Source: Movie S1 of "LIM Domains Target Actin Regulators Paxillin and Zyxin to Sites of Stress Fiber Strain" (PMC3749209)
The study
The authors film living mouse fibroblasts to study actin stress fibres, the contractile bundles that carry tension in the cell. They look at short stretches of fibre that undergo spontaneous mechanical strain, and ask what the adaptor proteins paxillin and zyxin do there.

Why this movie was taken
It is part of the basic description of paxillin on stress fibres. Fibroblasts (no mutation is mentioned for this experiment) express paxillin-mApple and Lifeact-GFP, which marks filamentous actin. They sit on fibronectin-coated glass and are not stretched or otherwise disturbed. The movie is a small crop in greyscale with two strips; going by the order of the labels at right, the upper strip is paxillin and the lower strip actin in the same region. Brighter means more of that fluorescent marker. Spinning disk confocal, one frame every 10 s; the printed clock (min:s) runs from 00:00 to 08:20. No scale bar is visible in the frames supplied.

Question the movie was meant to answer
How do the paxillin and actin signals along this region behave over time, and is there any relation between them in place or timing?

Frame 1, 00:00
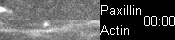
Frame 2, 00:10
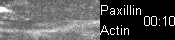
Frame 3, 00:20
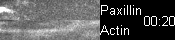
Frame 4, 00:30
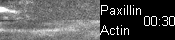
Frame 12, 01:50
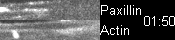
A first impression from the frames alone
The adhesion's paxillin spike may be torn off and carried inward as the first fibre-bound paxillin. Frames: the adhesion has a long bright spike at 00:30. At 00:40 to 00:50 its bright part is less than half as long, leaving only a dim thread along the fibre. By 01:10 a separate bright paxillin patch lies further along the same line. By eye, that patch is about where the spike tip would be if carried inward at the Lifeact sliding rate in the notes (2 to 3% of visible length per 10 s). The shortening coincides with the start of fastest sliding. Inference: the fibre-adhesion junction may yield first and carry adhesion scaffold with it, seeding the streak. The patch is brighter than the thread before it, so recruitment from the cytoplasm must also contribute. This could explain why paxillin does not lag actin loss beside the adhesion.

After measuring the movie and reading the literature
Origin of first paxillin streak is unresolved
In one filmed event the bright tip beside a cell adhesion dims just before a paxillin streak appears further along the stretched fibre; local recruitment must supply most of the streak, but the movie cannot tell whether its first few seconds include paxillin carried from the adhesion.

The test that would settle this, marking paxillin by where it came from, cannot be run on this movie, and no paper opened here reports it. The event is also a single one.

When a stress fibre overstretches, paxillin gathers on the weak stretch. The first reader suggested that the first of it is the tip of the neighbouring adhesion, torn off and carried inward. The sequence is mostly real: a spike is longest at 00:30, dims at 00:40, and a patch stands further in by 01:00. Two details change. The spike is itself new, growing nearly fourfold in 30 s, and most of it stays as a dim thread. Parallel fibres carry faint paxillin from about 00:10.

Most of the streak cannot be transferred adhesion. By 01:10 the adhesion and spike have lost about 980 units net, and the fibre has gained about 8600 (the saturated core makes the loss a minimum). In three of five other movies, S2, S5 and S10, a patch arises with no measurable source beside it, so a seed is not generally needed.

The first 10-20 s are another matter. At 00:40 the loss equals 75% of the gain, at 00:50 52%. The patch's trailing edge traces back to the spike. The paxillin front looked faster than the fibre by cross-correlation, but the edge of the bright actin moves just as fast (3.5-5.3 against 4.3-5.1 px/frame), so that test fails. The one other movie with the same layout, zyxin-null S3, also shows its adhesion retreat slightly as the patch forms, 8% by mass against a patch as large as the adhesion itself. Against carriage, signal along the likely paths dips before it rises, and a weak remnant barely moves; stretching could explain the dip.

The source paper shows this event in Fig 1B and plots the early dip in Fig 1C without discussing either origin or dip. FAK and phospho-paxillin are absent from strain sites. The nearest other paper, PMC3711034, finds paxillin but no integrin, talin or ILK at damaged fibres. That speaks against a torn piece of whole adhesion, not against paxillin alone.

Verdict: the dimming and patch are seen; the cause is untested. Local recruitment beginning beside the adhesion is the best account (about 75%, inferred). A small carried seed remains possible (about 18%), compatible with two of two events of this layout and demonstrated in neither.

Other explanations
1. Carried seed plus dominant recruitment: about 18%. For: the five points listed as against above. Against: stationary-looking weak bead (x=15, 16, 17 in frames 5, 6, 8, not found in frame 7), dim interval along pathlines, patches without a source in 3 of 5 movies. A seed is then not required in general, though it might still occur here.
2. Torn adhesion tip supplies most of the streak: about 3%. Against: net loss 11% of gain at frame 8. Also PMC3711034 found no alpha-V integrin, talin or ILK at damaged fibres, against transfer of whole scaffold, though not of paxillin alone.
3. Focus or saturation artefact: about 4%. For: the core loses signal too at frame 5 and is saturated. Against: spike zone almost unsaturated, background flat.

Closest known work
Nearest opened: PMC3711034 (passages). Same: transient paxillin on damaged stress fibres, earlier than zyxin, through the LIM half; alpha-V integrin, talin and ILK are not recruited, and the damage response is said to be independent of adhesion formation via integrins. Differs: AFM-imposed damage; source of paxillin not traced in the passages read. It cites Guo and Wang 2007 for zyxin flow from adhesions along fibres, not opened here. 
PMC3749209 (source, opened): same event, origin not discussed. 
PMC11118565 (search opening only): zyxin binds tensed actin directly. PMC8007706 (search opening only): whole adhesions sliding inward. 
Left as new: only the unproven possibility of a small carried seed, and the dimming of the abutting adhesion zone (2 of 2 events with this layout, S1 and S3).

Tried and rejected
Withdrawn after recheck: that the paxillin front outruns the fibre (the actin edge moves equally fast), and that the S3 adhesion does not shorten (it retreats by 3 px and loses 8% by frame 8, 7 px by frame 11). Narrowed: 'none of five movies', since only S3 has the layout. Tracking the spike as one moving packet failed: correlation peaks are broad at frames 4-7. The 60-level front slope is unusable because the edge jumps from x=7 to 33. Bleaching and duplicate frames rejected. In S9 the flank falls from 26-28 to 18 before and at onset and then stays near 16 while the patch grows, so it supports neither side. In S10 the patch's left flank brightens as the streak spreads. A check failed on a missing module. Searches gave no origin-tracing test for paxillin.

